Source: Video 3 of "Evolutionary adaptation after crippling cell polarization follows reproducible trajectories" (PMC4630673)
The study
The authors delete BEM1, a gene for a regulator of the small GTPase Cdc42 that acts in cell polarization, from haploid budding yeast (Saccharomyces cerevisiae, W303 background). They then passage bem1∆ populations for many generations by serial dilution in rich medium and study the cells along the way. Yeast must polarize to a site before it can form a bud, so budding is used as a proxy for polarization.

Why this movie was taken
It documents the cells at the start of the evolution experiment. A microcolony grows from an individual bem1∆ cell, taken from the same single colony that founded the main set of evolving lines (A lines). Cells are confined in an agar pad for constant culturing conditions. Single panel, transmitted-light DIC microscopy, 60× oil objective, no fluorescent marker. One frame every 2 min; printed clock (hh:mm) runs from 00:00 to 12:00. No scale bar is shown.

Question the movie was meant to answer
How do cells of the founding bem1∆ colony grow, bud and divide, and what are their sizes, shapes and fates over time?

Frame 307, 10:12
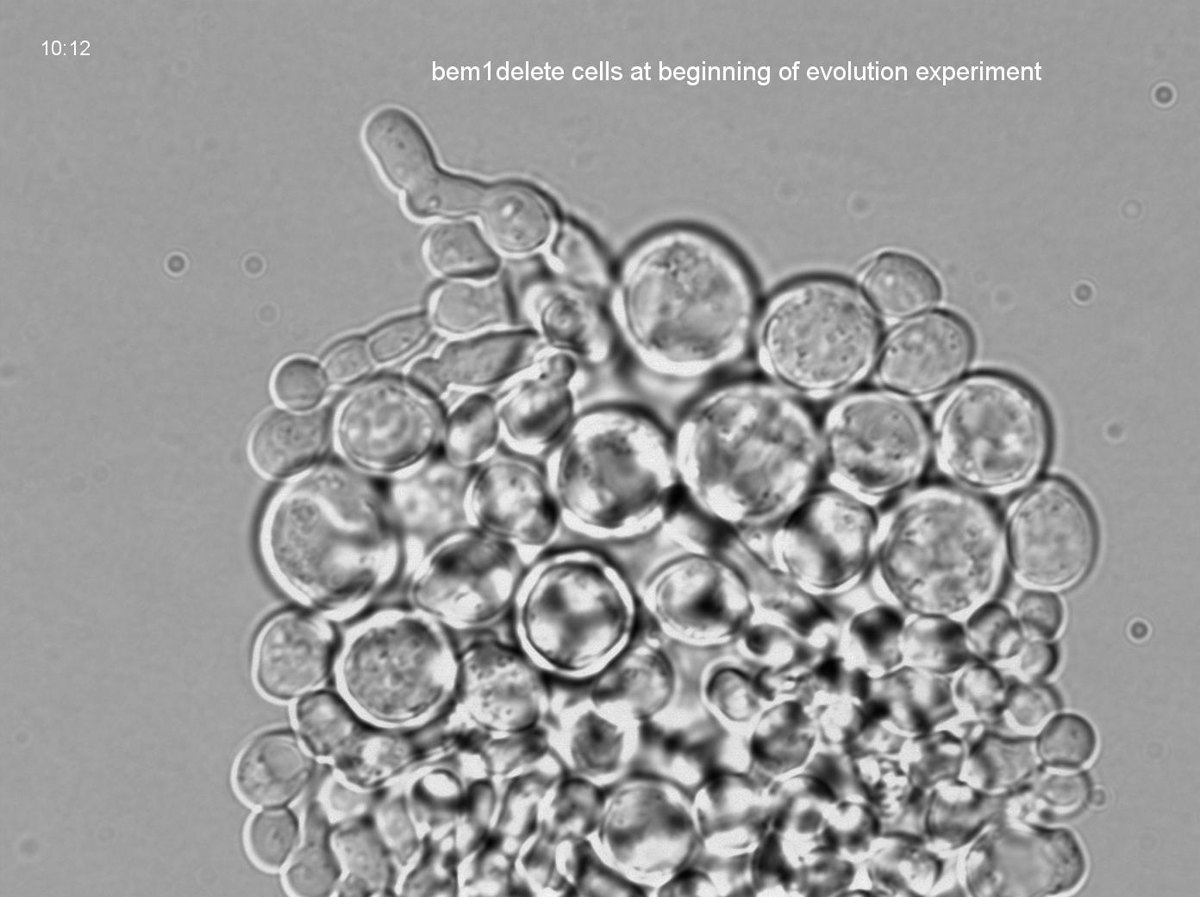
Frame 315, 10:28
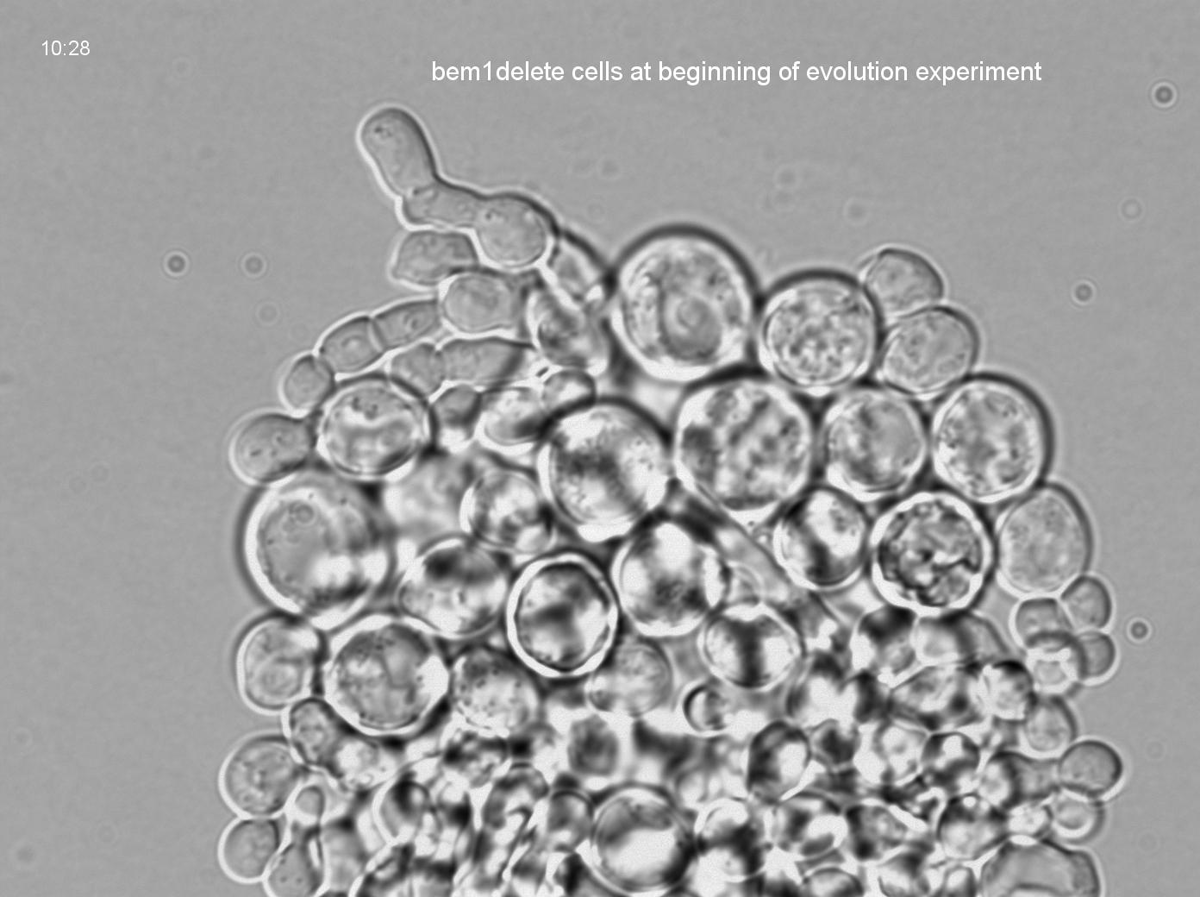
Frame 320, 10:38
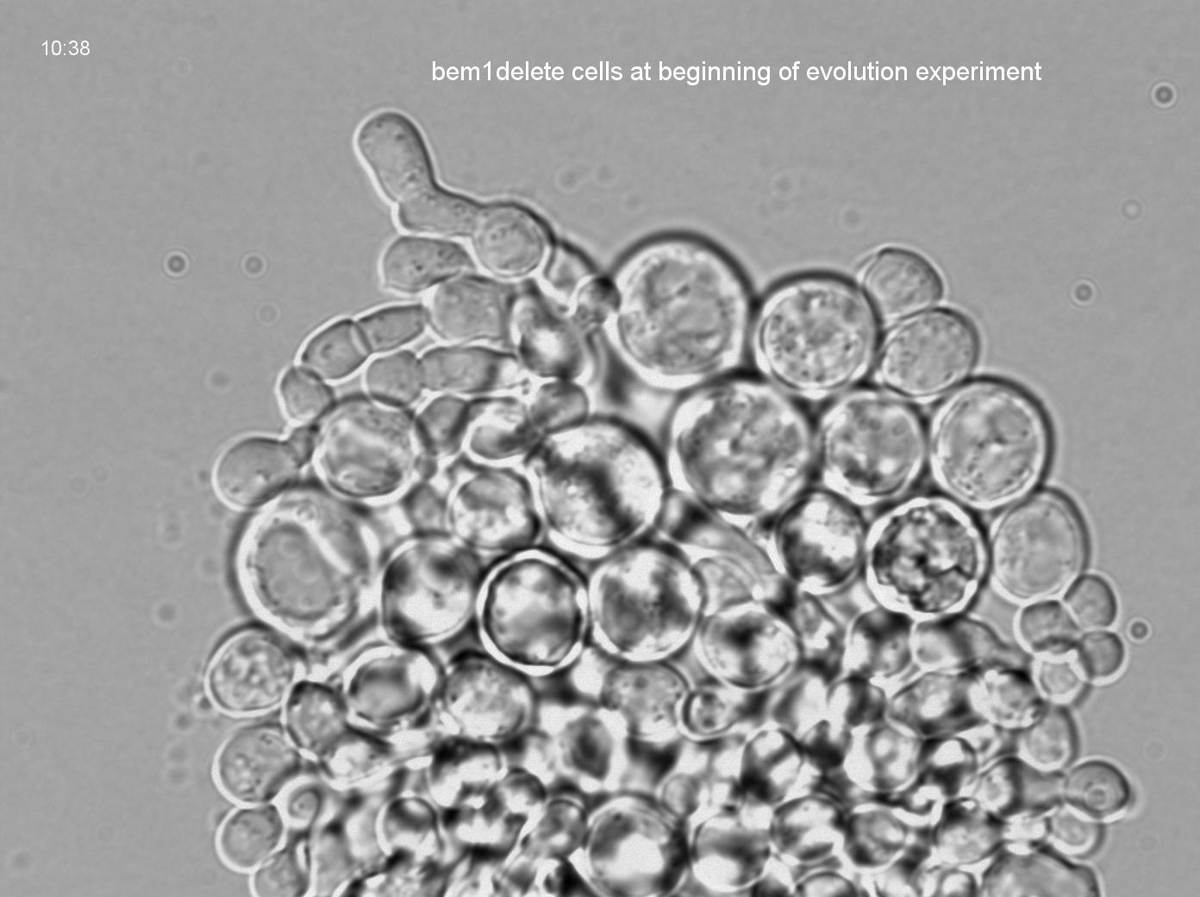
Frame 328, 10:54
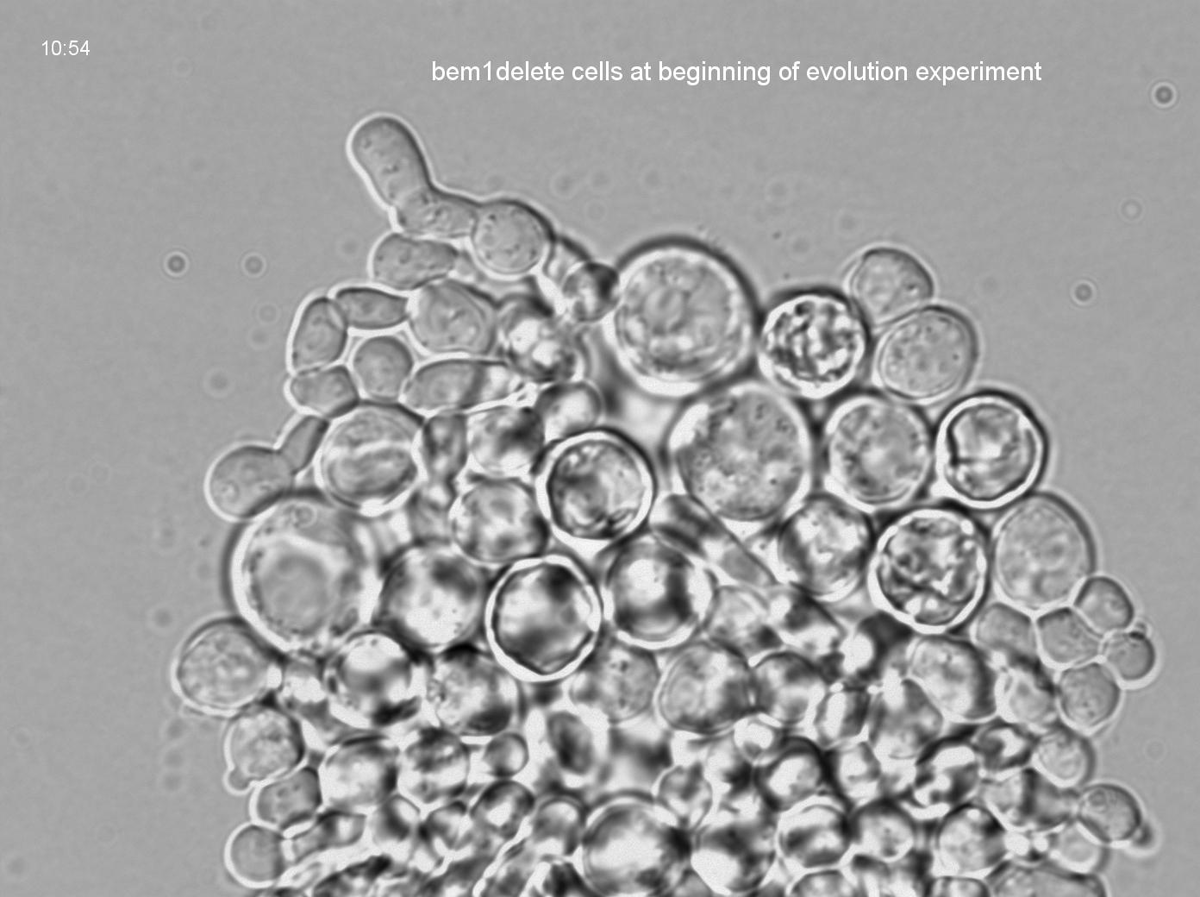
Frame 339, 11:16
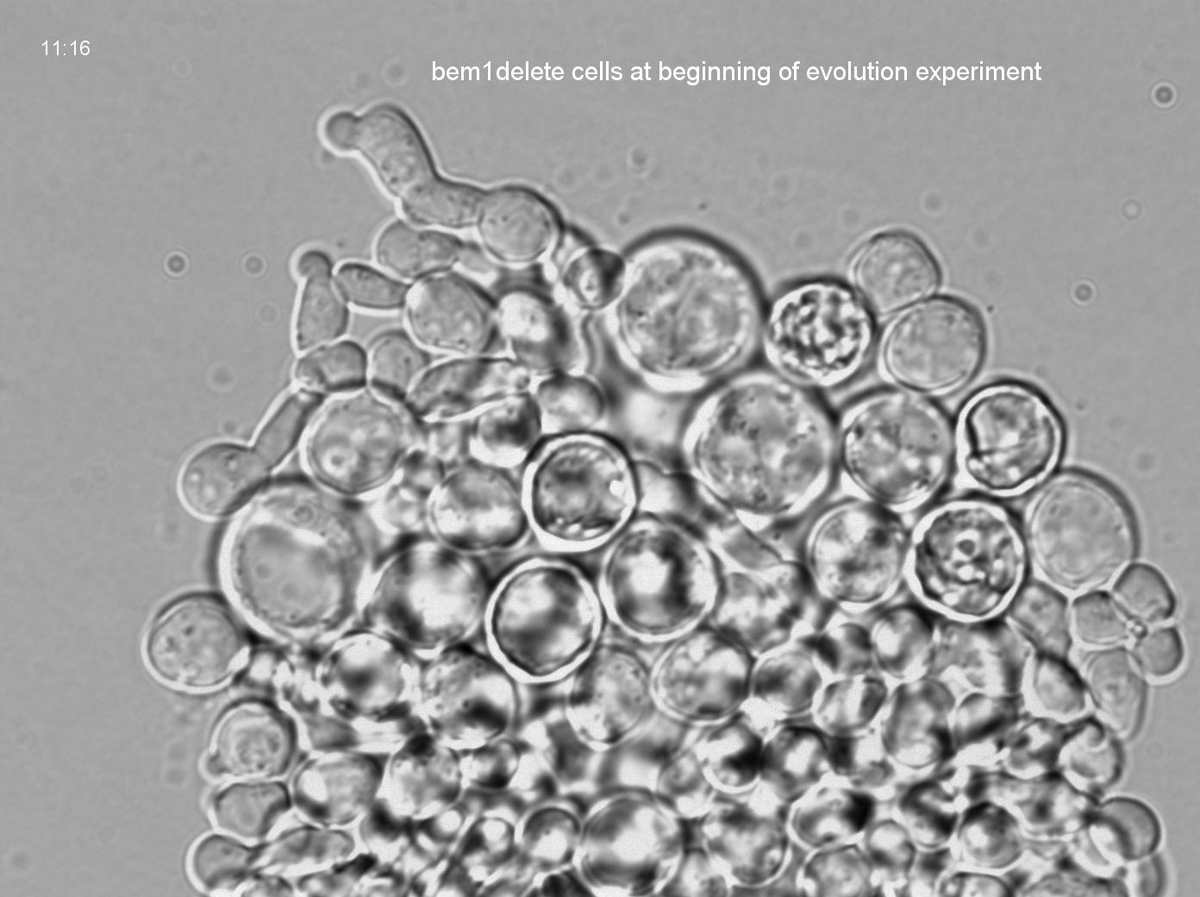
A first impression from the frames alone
Giant-cell fate may follow family lines: a probable mother-daughter pair stays full, while cells budded around one founder fail within about half an hour. Seen: the two upper giants still full at 12:00 trace back to the large round cell above the first collapsed mother and the body that emerged at its edge at about 06:18. Neither shows a clear later bud. The formerly angular cell, its outer neighbour and the right-flank giant arose around the starting big round cell and fail between 10:20 and 10:52. The body that best traces to that founder stays full. Inference: relatives may share a failure-setting state such as ploidy, wall composition or time since the last bud, and the founder may outlive its daughters. The angular cell's neighbour has an uncertain mother, and shared position confounds kinship.

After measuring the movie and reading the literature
No evidence giant-cell collapse runs in families
In one 12-hour movie of a yeast colony lacking BEM1, the giant cells named by the first reader survive or collapse as described, but once two overlooked giants are added, fate agrees in only 3 of 7 mother-daughter pairs, which is what chance would give.

Limits first. Nine cells with traced or probable kin were scored, in one colony, chosen by hand. No neck marker, DNA measure or second colony with known kinship exists, so a modest family effect cannot be excluded.

Yeast lacking BEM1 often cannot choose a bud site, swell, and sometimes burst. The first reader proposed that bursting here follows family: one mother-daughter pair of giants survives, while daughters of another founder fail together.

The named events are real. The swollen starting mother S budded T at frame 9, and T budded T2 at frames 189-190. Both are full at 12:00. The starting round cell R budded D and A. N appeared at the R/D junction; its mother is undecided. D collapses at 10:20, A by 10:46 and N at 10:52, each shrinking with a jump in texture. R, judged by eye, stays full.

The selection of cells is what fails. M appeared at frames 58-66 between S and the left cell L and stayed beside S when L swung away; L was still growing its own bud, so S is the likelier mother. That is inference. P budded from M at frames 113-114. I followed M through a change of focus. M collapses at 10:12 and P at 10:40, alongside R's family. S itself collapsed at about 04:20 while its daughter T lived. Of two founders, one outlives daughters and one does not.

Fates agree in 3 of 7 mother-daughter pairs, against 3.5 by chance; without both uncertain pairs, 2 of 5 against 2.5. Failure times are no closer within families (mean 23 min) than between them (20 min), and distance does not predict timing (rho = -0.10). Some facts favour the first reader: T and T2 agree, M and P agree, and D, A and N fail within 32 minutes. They do not outweigh the disagreements.

What remains is timing. Six giants, including left-flank G2, fail within about 40 minutes. A shared change in the pad could do this, but the cluster was noticed afterwards and its cause is untested. Size does not settle fate: T and T2 outgrow those six and survive, yet G, the largest, collapses later, as does a smaller edge cell.

The source paper reports that large bem1-delete cells often lyse (16 of 35); Figure 1 supplement 1 appears to show this colony before S collapses. Figures 2-4 were not opened. Video 2 shows large cells failing with unknown kinship. Family-linked fate is unsupported here; the collapses look like the known lysis.

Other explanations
1. Inherited failure state (ploidy, wall), as proposed: about 10%. For: T/T2 both full; M/P both fail; D, A, N cluster. Against: S/T, R/D and R/A disagree, T and its likely sister M disagree; permutation P = 0.69-0.87.
2. Founders outlive daughters as a rule: under 5%. For: R (1 of 2 founders traced). Against: S (1 of 2) collapses first while T lives.
3. Neighbour effect or spreading wave: about 5%. For: D and N touch, as do M and P. Against: time difference against distance among six collapses, rho = -0.10, p = 0.60.
4. Shared change in the field (medium, temperature, pressure), a possible contributor to timing and compatible with the best explanation: about 30%. For: 6 of the 7 giants that collapse after frame 181 do so in frames 307-327; uniform-time scan p about 0.0006. Against: post hoc, hand-picked cells; T, T2, R and many small cells continue. No temperature, medium or pressure readout exists.
5. Size threshold: does not by itself explain who fails. T and T2 (69 px at frame 300) exceed the six failures of the window (58-68 px). But G, the largest fitted cell (about 84 px before failing), does collapse, so size may still raise risk.
6. Focus or display artefact: excluded for D, A, N, M and P, since neighbours in the same frames are unchanged and the state persists.

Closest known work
PMC4630673 (source; opened, passages read): same strain, same colony, lysis of large cells reported; no kin comparison found. Nearest known result. 
PMC5597794 (opened, passages read): follows single fission-yeast lineages to death, constant death rates and stochastic death; different species, no polarity mutant.
PMC6386581 (listing only): excessive growth in budding yeast dilutes cytoplasm; possible background, not kinship or lysis.
PMC6299096 (listing only): sister cancer cells share fate independent of proximity; the kind of test the claim would need, another system.
Six searches found no paper on kin-correlated lysis of bem1-delete giants. Nothing is left as new: the kin effect is not shown, and the lysis is known.

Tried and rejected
Circle and texture tracking: works for D, A, N and P; M shows in radius only; unreliable for R and, after collapse, G2. Spatial wave: no relation. Size: does not separate fates, though the largest cell, G, fails. Bud history: failing A budded at about frame 198 and a bud emerged on failing N at about 262-266, but surviving T had budded too. Giant-only collapse: a smaller left-edge cell also collapses by frame 356. Video 2: three large cells fail at about frames 93-94, 97-98 and 110-112, kinship unknown. Not run: complete segmentation, marker or DNA tests, more colonies.

